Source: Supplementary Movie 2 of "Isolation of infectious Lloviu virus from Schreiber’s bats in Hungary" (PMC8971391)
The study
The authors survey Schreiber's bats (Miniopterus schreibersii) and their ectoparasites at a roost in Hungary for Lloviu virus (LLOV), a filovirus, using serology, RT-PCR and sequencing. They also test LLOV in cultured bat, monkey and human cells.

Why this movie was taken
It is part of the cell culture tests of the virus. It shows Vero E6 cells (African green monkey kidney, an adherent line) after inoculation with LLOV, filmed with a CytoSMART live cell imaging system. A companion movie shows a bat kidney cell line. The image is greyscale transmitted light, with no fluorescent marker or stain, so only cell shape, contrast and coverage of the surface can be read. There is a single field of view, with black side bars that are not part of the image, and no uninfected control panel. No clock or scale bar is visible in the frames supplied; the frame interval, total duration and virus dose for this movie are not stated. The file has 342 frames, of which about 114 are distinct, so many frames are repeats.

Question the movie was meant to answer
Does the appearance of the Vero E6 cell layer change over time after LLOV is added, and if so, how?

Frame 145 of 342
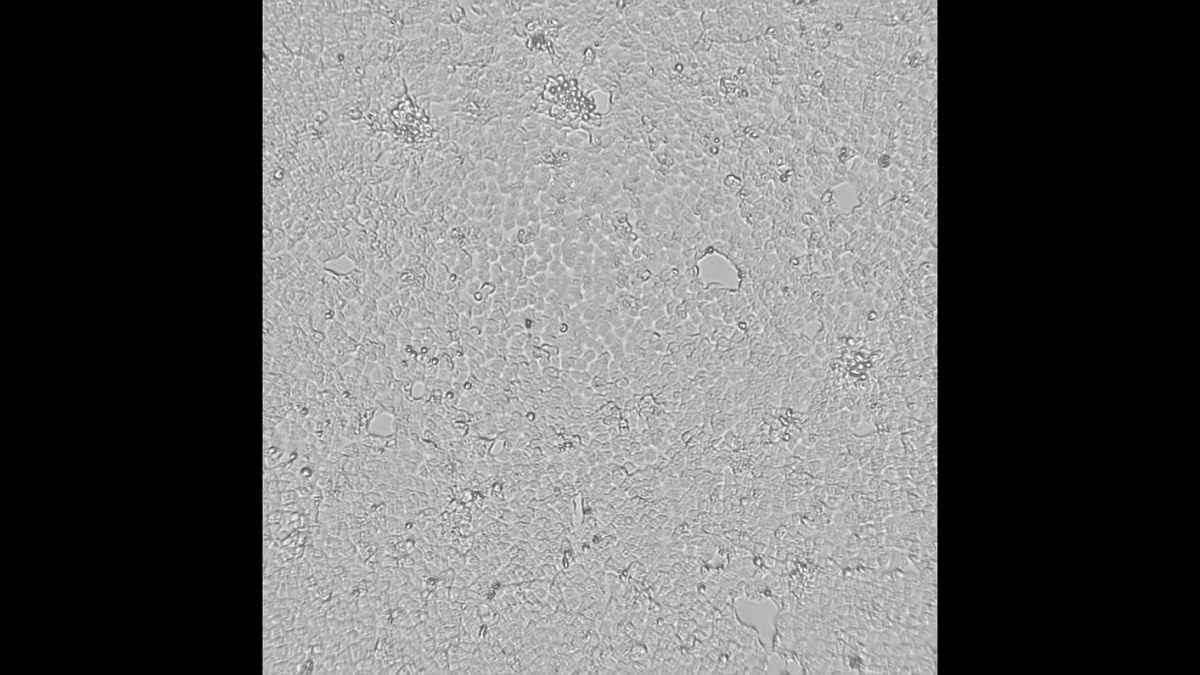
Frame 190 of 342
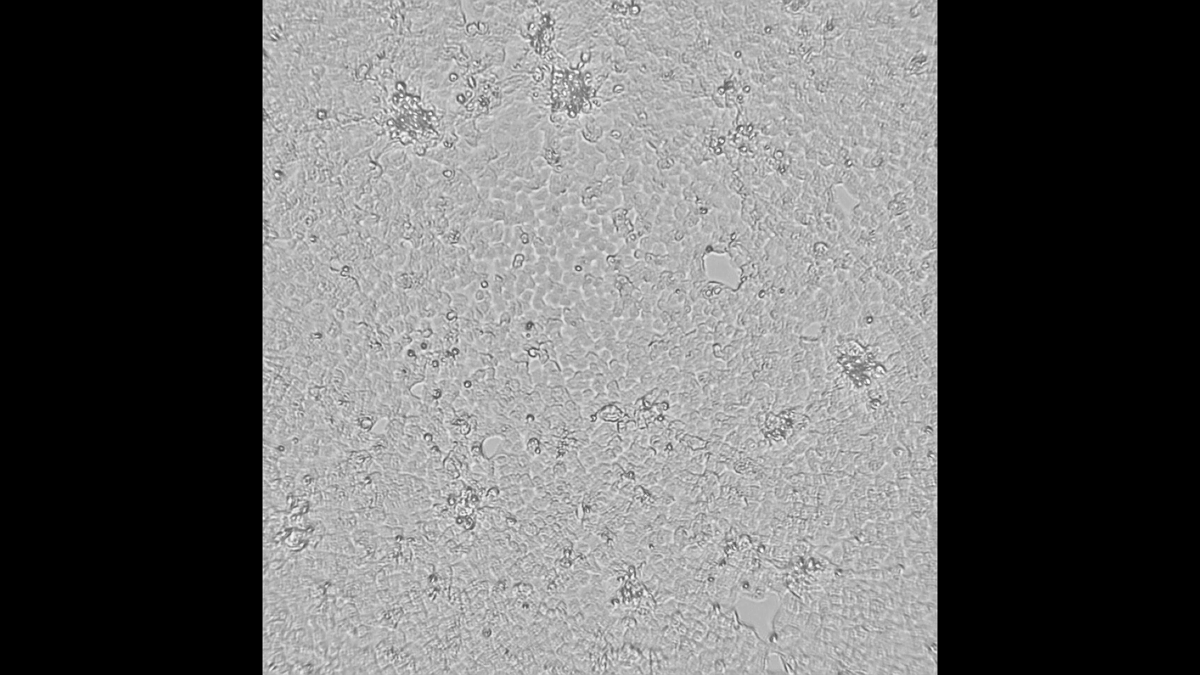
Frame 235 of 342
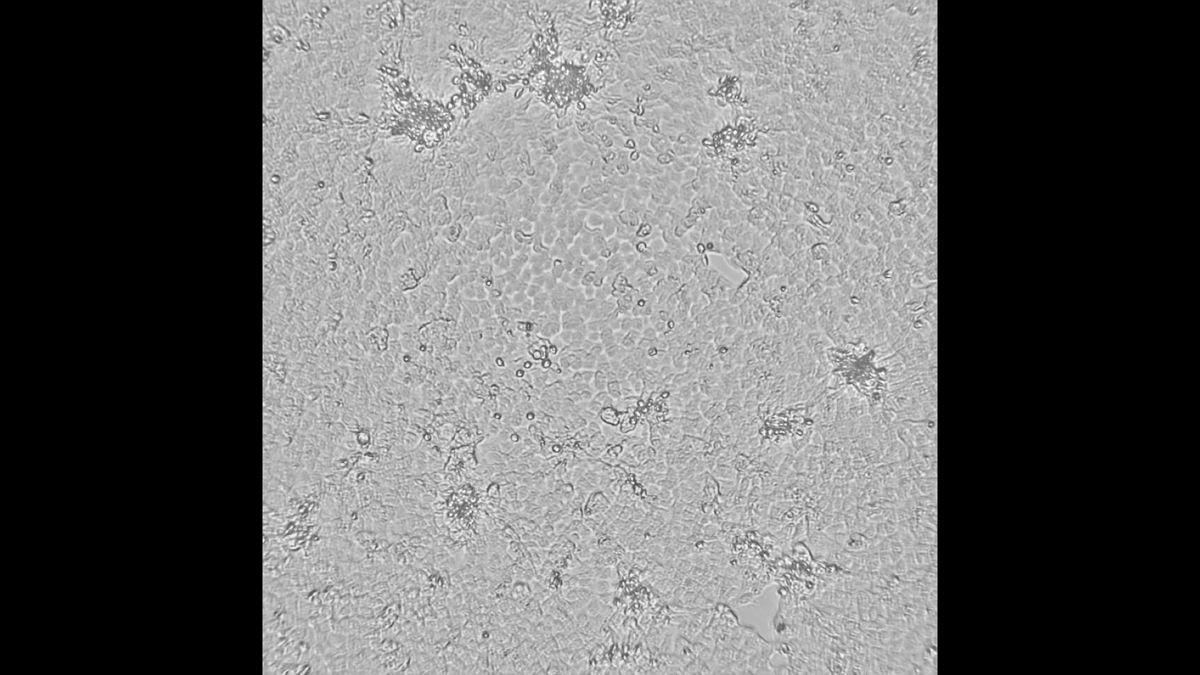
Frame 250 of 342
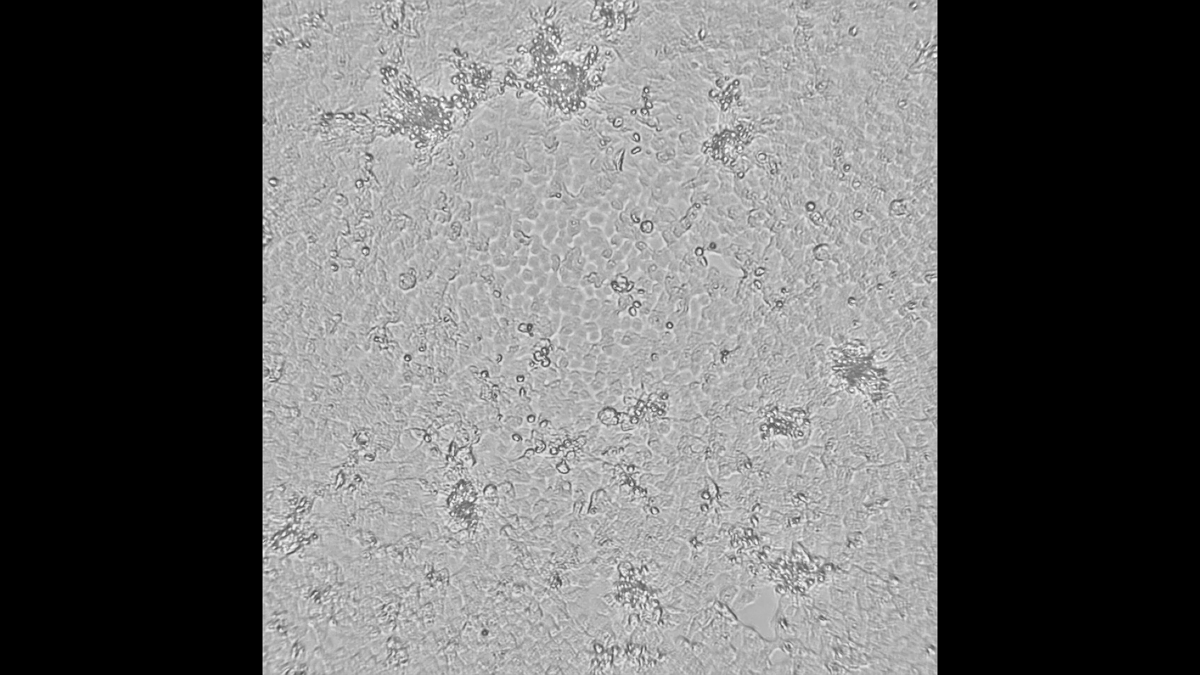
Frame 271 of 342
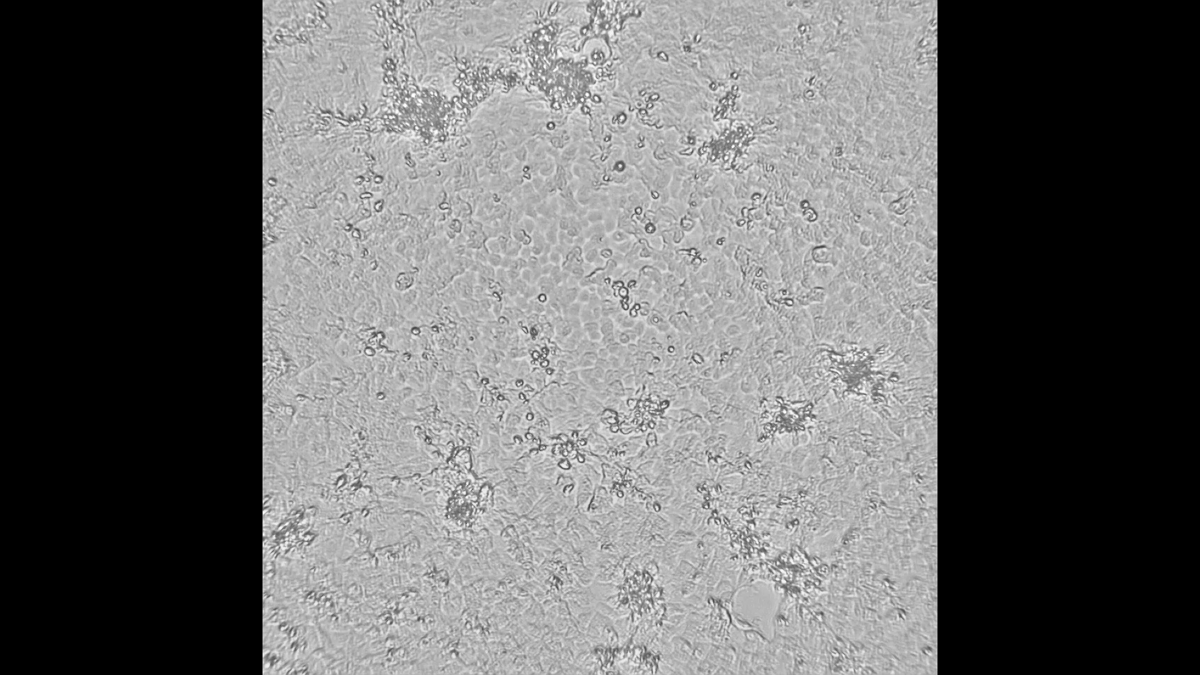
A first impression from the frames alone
Two failure modes with different timing: staggered heaps first, near-simultaneous perforation much later. Frames show heaps of rounded cells starting one site at a time from about frame 59 and growing for around 200 frames while most early gaps sealed. After about 310, and especially 328-340, smooth holes open at many distant sites within a few recording steps. If LLOV simply spread outward from foci, perforation should also be staggered and centred on the oldest heaps. Inference: heaps could mark first-round infected cells, while the late holes mark a threshold reached by the whole layer (later rounds of infection, exhausted repair, or tension exceeding adhesion). A shared non-viral trigger could also synchronise them.

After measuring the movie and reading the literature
Late holes in virus-treated monkey cell layer
In one film of a monkey kidney cell sheet given a bat filovirus, mounds of rounded cells appear one by one for most of the film, then bare holes multiply over the last steps, and 35 holes checked by eye were no closer to the mounds than chance.

Three tests the causal claim needs cannot be run here: a mock Vero movie, a repeat field and a virus signal over time. The only companion movie, of a bat line, does not show the sequence. What follows describes one field.

Mounds of rounded cells come first. The 26 heaps at frame 271 began between 64 and 265, their area doubling about every 13 recording steps. Early gaps were few; four of five clear ones closed and one became the largest hole. From 295 to 340, 16 steps, holes rise from 9 to 48 and area from 1.15% to 8.05%, better fitted by an exponential than a line. Other thresholds agree. Of 41 automatic late births, 35 look like real bare patches by eye.

The first reader's "near-simultaneous" is too strong: hole onsets fill the late window. Nor do heaps stop, since 41 of 71 heap births fall in it, some owed to a focus change. The film ends during the rise, so the true spread of hole onsets is unknown.

The claim that holes are not centred on heaps stands, within limits. The 35 births lie a median 45.6 px from a heap against 43.8 by chance, with 10 of 35 within 30 px against 12 expected. A strong link would have been found; one involving a quarter of holes had about even odds of being missed.

An apparent bottom-to-top order was a candidate for something new. It is strong in the 35 (rho -0.76), but drops to -0.39 (p=0.09, n=20) in interior holes without last-frame births, and automatic births required to persist give no significant order at four thresholds. I treat it as tentative.

Handling is a real confound. Focus changed at 274 and 295, and the field jumped at 283, just before the rise. The smooth later acceleration argues against a simple knock but cannot exclude a trigger.

The paper shows this as CPE without measuring it; the authors told reviewers that CPE was massive and that kinetics would follow later. Uninfected Vero E6 reportedly last two weeks. Filovirus glycoprotein can loosen cells, infected cells can form mounds, and sheets can tear open through contraction.

Best reading: ordinary accelerating cytopathic effect, probably over several rounds, with failing gap closure and a possible push from handling. Heaps as first-round cells, and a sheet-wide threshold, are inference only.

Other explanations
1. Handling or fluid disturbance (20%). FOR: jump at 283 and focus changes at 274 and 295 precede the rise; a jump at 58 lies in the early-gap period; a vertical gradient would fit. AGAINST: early gaps were opening before 58; holes accelerate over 16 steps rather than jump and relax. Cannot be excluded as a trigger.
2. Rupture of a sheet under tension (15%; may combine with infection). FOR: smooth round margins and quick enlargement; smooth-muscle sheets open holes through contraction. AGAINST: no force readout; there holes come before clusters, the reverse order.
3. Ageing or nutrient loss alone (5%). FOR: no mock Vero movie. AGAINST: two-week stability reported.
4. Two separate failure modes with a sheet-wide synchronous threshold, as first written (5%). FOR: no heap-hole link in 35 births. AGAINST: onsets spread across the window; heaps multiply too. The film ends during the rise, so the full spread of hole onsets is unknown.
5. Focus artefact: rejected for the 35 births seen as bare patches in steady focus; it explains part of the change at 295 and the bat-movie jump.

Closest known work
Nearest: PMC8849519 (passages read): recombinant Lloviu virus grows slowly in Vero E6, and uninfected Vero E6 and SuBK12-08 last up to two weeks without CPE. Same virus and cell line; no time course of sheet failure in passages read. Left as new: only the descriptive sequence and the absence of a detected heap-hole link in one field.
PMC13335069 (passages read): Marburg glycoprotein rounds and detaches viable HEK293T cells and weakens monolayers; no heap/hole timing seen.
PMC11854656 (passages read): rotavirus second round confined to cells around the first dead cell; local, unlike holes here.
PMC9257086 (passages read): Listeria-infected cells squeezed into mounds by neighbours; no late perforation in passages read.
PMC10008632 (passages read): contractile smooth-muscle sheets open holes, then form clusters; reverse order, no infection.
PMC6249643 (passages read): label-free single-cell CPE, not sheet failure.
PMC11525174: search result only, not opened.

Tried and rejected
Vertical order of holes: strong with last-frame births, not significant without them or with persistence required; downgraded to tentative. First heap detector (local SD) missed plain heaps, discarded; replaced by smoothed dark-pixel density. Six automatic births judged doubtful by eye, near (228,30), (261,627), (7,163), (6,300), (71,85) and (634,466), removed; this judgement was mine and unblinded. Holes do not cluster round earlier holes (63.6 v 58.6 px). Dark rounded cells are not enriched in a ring before birth (0.119 v 0.119); lower central dark density beforehand is expected from a detector needing smooth patches and was not used. Heap births show no vertical order (rho 0.02 early, -0.03 late). The lowest band is slightly smoother at 295 and 319, which could favour earlier detection there. Late heap births lie no nearer old heaps than chance (34 v 24 px), but growth beside a heap is merged, so no conclusion. Frames 274-292 excluded for focus.

